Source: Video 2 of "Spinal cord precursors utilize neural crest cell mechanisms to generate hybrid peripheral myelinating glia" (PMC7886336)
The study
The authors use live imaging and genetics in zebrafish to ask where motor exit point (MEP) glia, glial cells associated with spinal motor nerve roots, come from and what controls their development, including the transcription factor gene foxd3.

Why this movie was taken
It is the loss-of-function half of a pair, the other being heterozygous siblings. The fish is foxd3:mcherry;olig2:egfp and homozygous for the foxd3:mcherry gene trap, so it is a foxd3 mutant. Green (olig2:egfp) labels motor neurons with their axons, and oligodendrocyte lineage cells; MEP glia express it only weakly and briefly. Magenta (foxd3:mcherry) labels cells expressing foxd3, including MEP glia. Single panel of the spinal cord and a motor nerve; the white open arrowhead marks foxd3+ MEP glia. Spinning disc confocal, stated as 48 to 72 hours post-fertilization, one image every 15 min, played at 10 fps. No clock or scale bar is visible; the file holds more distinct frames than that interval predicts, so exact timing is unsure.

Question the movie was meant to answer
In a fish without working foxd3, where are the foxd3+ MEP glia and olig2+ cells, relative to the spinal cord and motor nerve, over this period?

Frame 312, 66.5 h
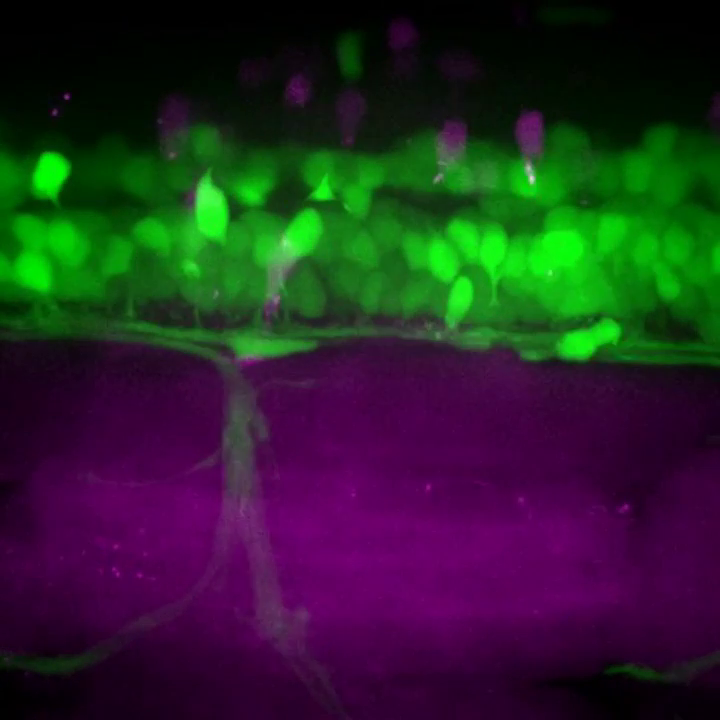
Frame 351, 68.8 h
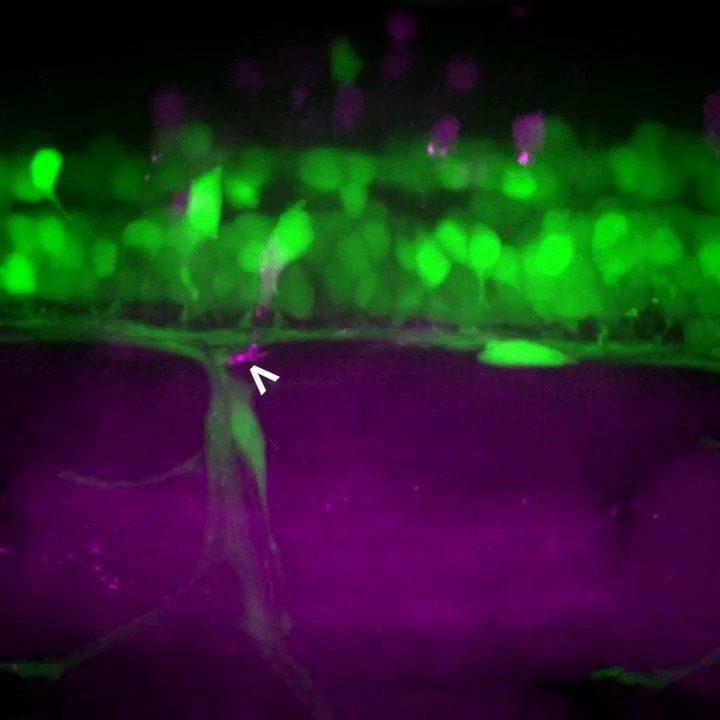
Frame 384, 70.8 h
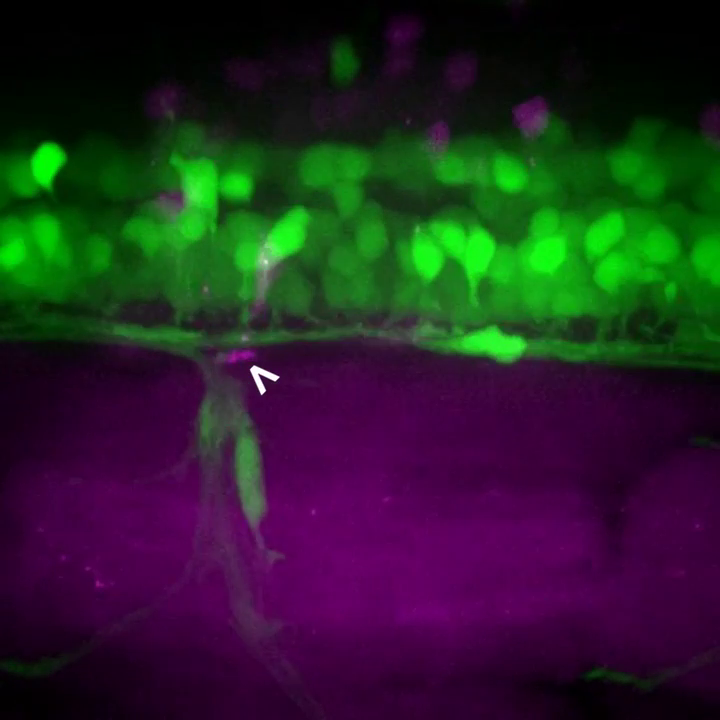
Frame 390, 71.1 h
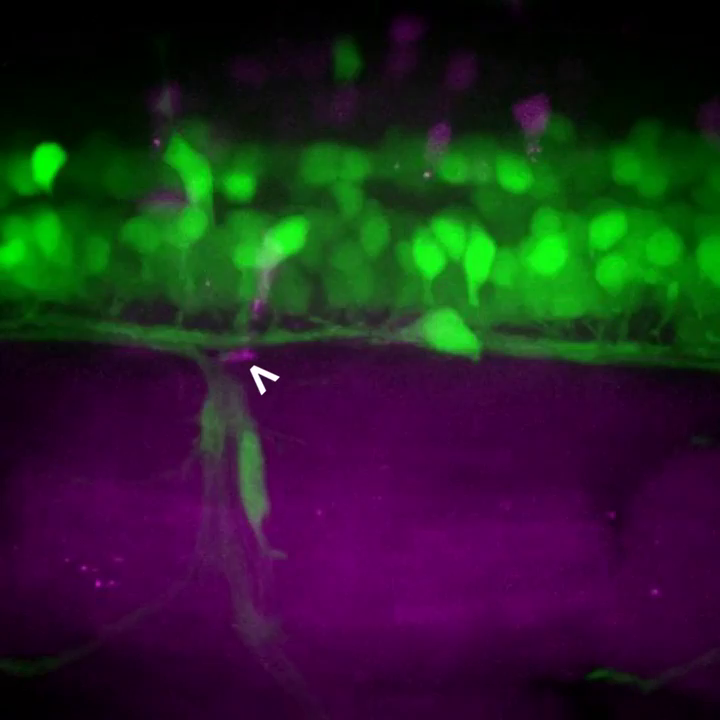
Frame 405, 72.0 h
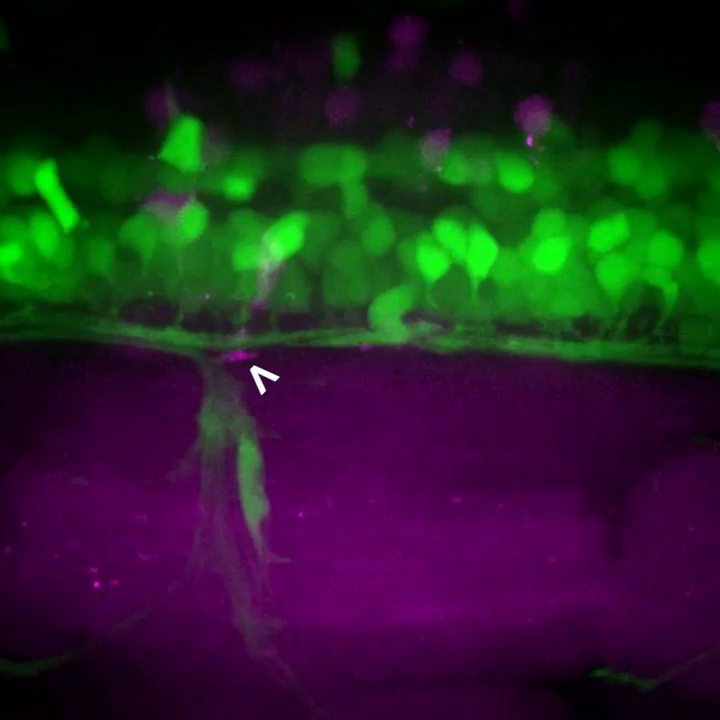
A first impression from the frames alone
An olig2+ cell leaves the cord through the motor exit point by an abrupt soma shift and then stays on the nerve. Seen: a cell that lay across the top of the root for hours slides over it by 68.6 h. In the next image (68.8 h) its body is gone from the border and a bright olig2+ spindle lies on the proximal nerve. It then lengthens, slows and stays to the end. Known: MEP glia normally keep oligodendrocyte progenitors inside the cord. Inference: an oligodendrocyte progenitor escapes because the Foxd3-deficient glial barrier fails. The move occurs between consecutive images, so identity rests on one disappearance coinciding with one appearance.

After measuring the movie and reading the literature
Spinal cord glia escapes along a motor nerve
In one zebrafish lacking working foxd3, one cell that looks like an oligodendrocyte progenitor moved along the edge of the spinal cord, waited for hours at the motor nerve's exit, then appeared on the nerve, matching the escaped progenitors the paper itself counted.

This movie cannot show why the cell left, and the crossing itself falls between two images. What follows is one exit at one nerve in one mutant, against none at one nerve in one sibling.

Motor exit point (MEP) glia normally settle on the proximal motor root and keep oligodendrocyte progenitors (OPCs) in the spinal cord. In this foxd3 mutant they stay in the cord, with a foxd3+ foot at the exit. The first reader saw an olig2+ cell vanish from the border and a spindle appear on the nerve, and proposed an escaped OPC.

The pixels agree. The cell bulges from the ventral olig2+ domain, moves along the border, lies over the foot for hours, then straddles the root and shifts onto the motor axon bundle. In one step the root empties of bright signal and the nerve gains it, and no bright cell remains along the border. A thin process already lay where the spindle's leading process later ran (by eye). The spindle slows and shows no detectable foxd3:mcherry, while the foot stays. Against this, the spindle is somewhat dimmer than the border cell, so a second cell from another depth is unlikely but not excluded. The step looks abrupt because images are 10-15 minutes apart.

In the sibling, 0 of 114 images show a bright cell below the exit. The same rule flags 18 of 136 images in the mutant, all from the jump onward; a looser rule also flags earlier mutant images and is not specific.

The rate comes from the paper: 14.07 peripheral OPCs per hemi-fish in 27 mutants against 0.07 in 15 siblings, with Sox10 staining. Smith and colleagues filmed OPCs leaving after MEP glia ablation, confirmed identity, and saw none after neural crest ablation. The cause is therefore supported by published work, not by this movie.

One loose end is whether stalled MEP glia have lost repulsion. The progenitor overlapped the foot's rim in 29 of 36 images, but not continuously, with little foot visible in 15, and none in the last image before exit. Projection can mimic contact, and the glia's position inside the cord would explain the failure equally well. This is a weak lead.

Verdict: the observation is real, the interpretation is the paper's own, and nothing new is established beyond a filmed example.

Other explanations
1) Spindle came from another depth and the border cell was lost separately: needs two coincident events; no focus change seen and a matching process existed beforehand, but the dimmer spindle leaves room for it. About 6%.
2) Border cell moved on along the cord: no bright body at x 0-400 afterwards. About 1%.
3) A MEP glial cell escaping late: the foxd3+ cell and foot stay put and the spindle shows no mCherry, though weak mCherry could hide in muscle background. About 3%.
4) Schwann or perineurial cell turning on olig2: contradicted by the traced origin; mutants lack Schwann cells. About 1%.
5) Migrating motor neuron: olig2:egfp allows it, but the paper's peripheral cells are Sox10+. About 3%.
6) Permissive cause is loss of neural crest glia, which mutants also lack: Smith et al. saw no OPC exit after neural crest ablation. 10-15% for some contribution; this movie cannot separate them.

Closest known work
PMC7886336 (source, opened): same mutant and same ectopic OPCs, quantified at 3 dpf; end points rather than a described exit.
PMC4181976 (Smith et al. 2014, opened; nearest independent paper): after MEP glia ablation OPCs extend processes and exit in time-lapse (Fig. 8B,C, Video S6), confirmed in olig2:dsred;sox10:eos; also in erbb3b mutants, where they become static by 75 hpf. Normally OPC processes stay in the periphery no longer than about 10 min and retract on contact. Differs: glia ablated, or erbb3b lost, rather than stalled inside a foxd3 mutant cord.
What is left as new: only the filmed sequence in this genotype, n = 1, which is detail, not a new finding.
PMC10562931 (opened at OPC/foxd3 passages): nothing closer.
PMC6190867, PMC12873578: search results only. Fontenas et al. 2019: not found or read.

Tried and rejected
Splice, repeated frame or focus change at 350-351: rejected. First border-cell measures used wrong rows, redone. Automatic process length failed. First foot measure returned nothing, redone on every other image and then on every image, which broke my earlier claim of about 35 consecutive images of overlap. Looser soma threshold gave false positives in the mutant from frame 59. Video 6: no olig2 label.

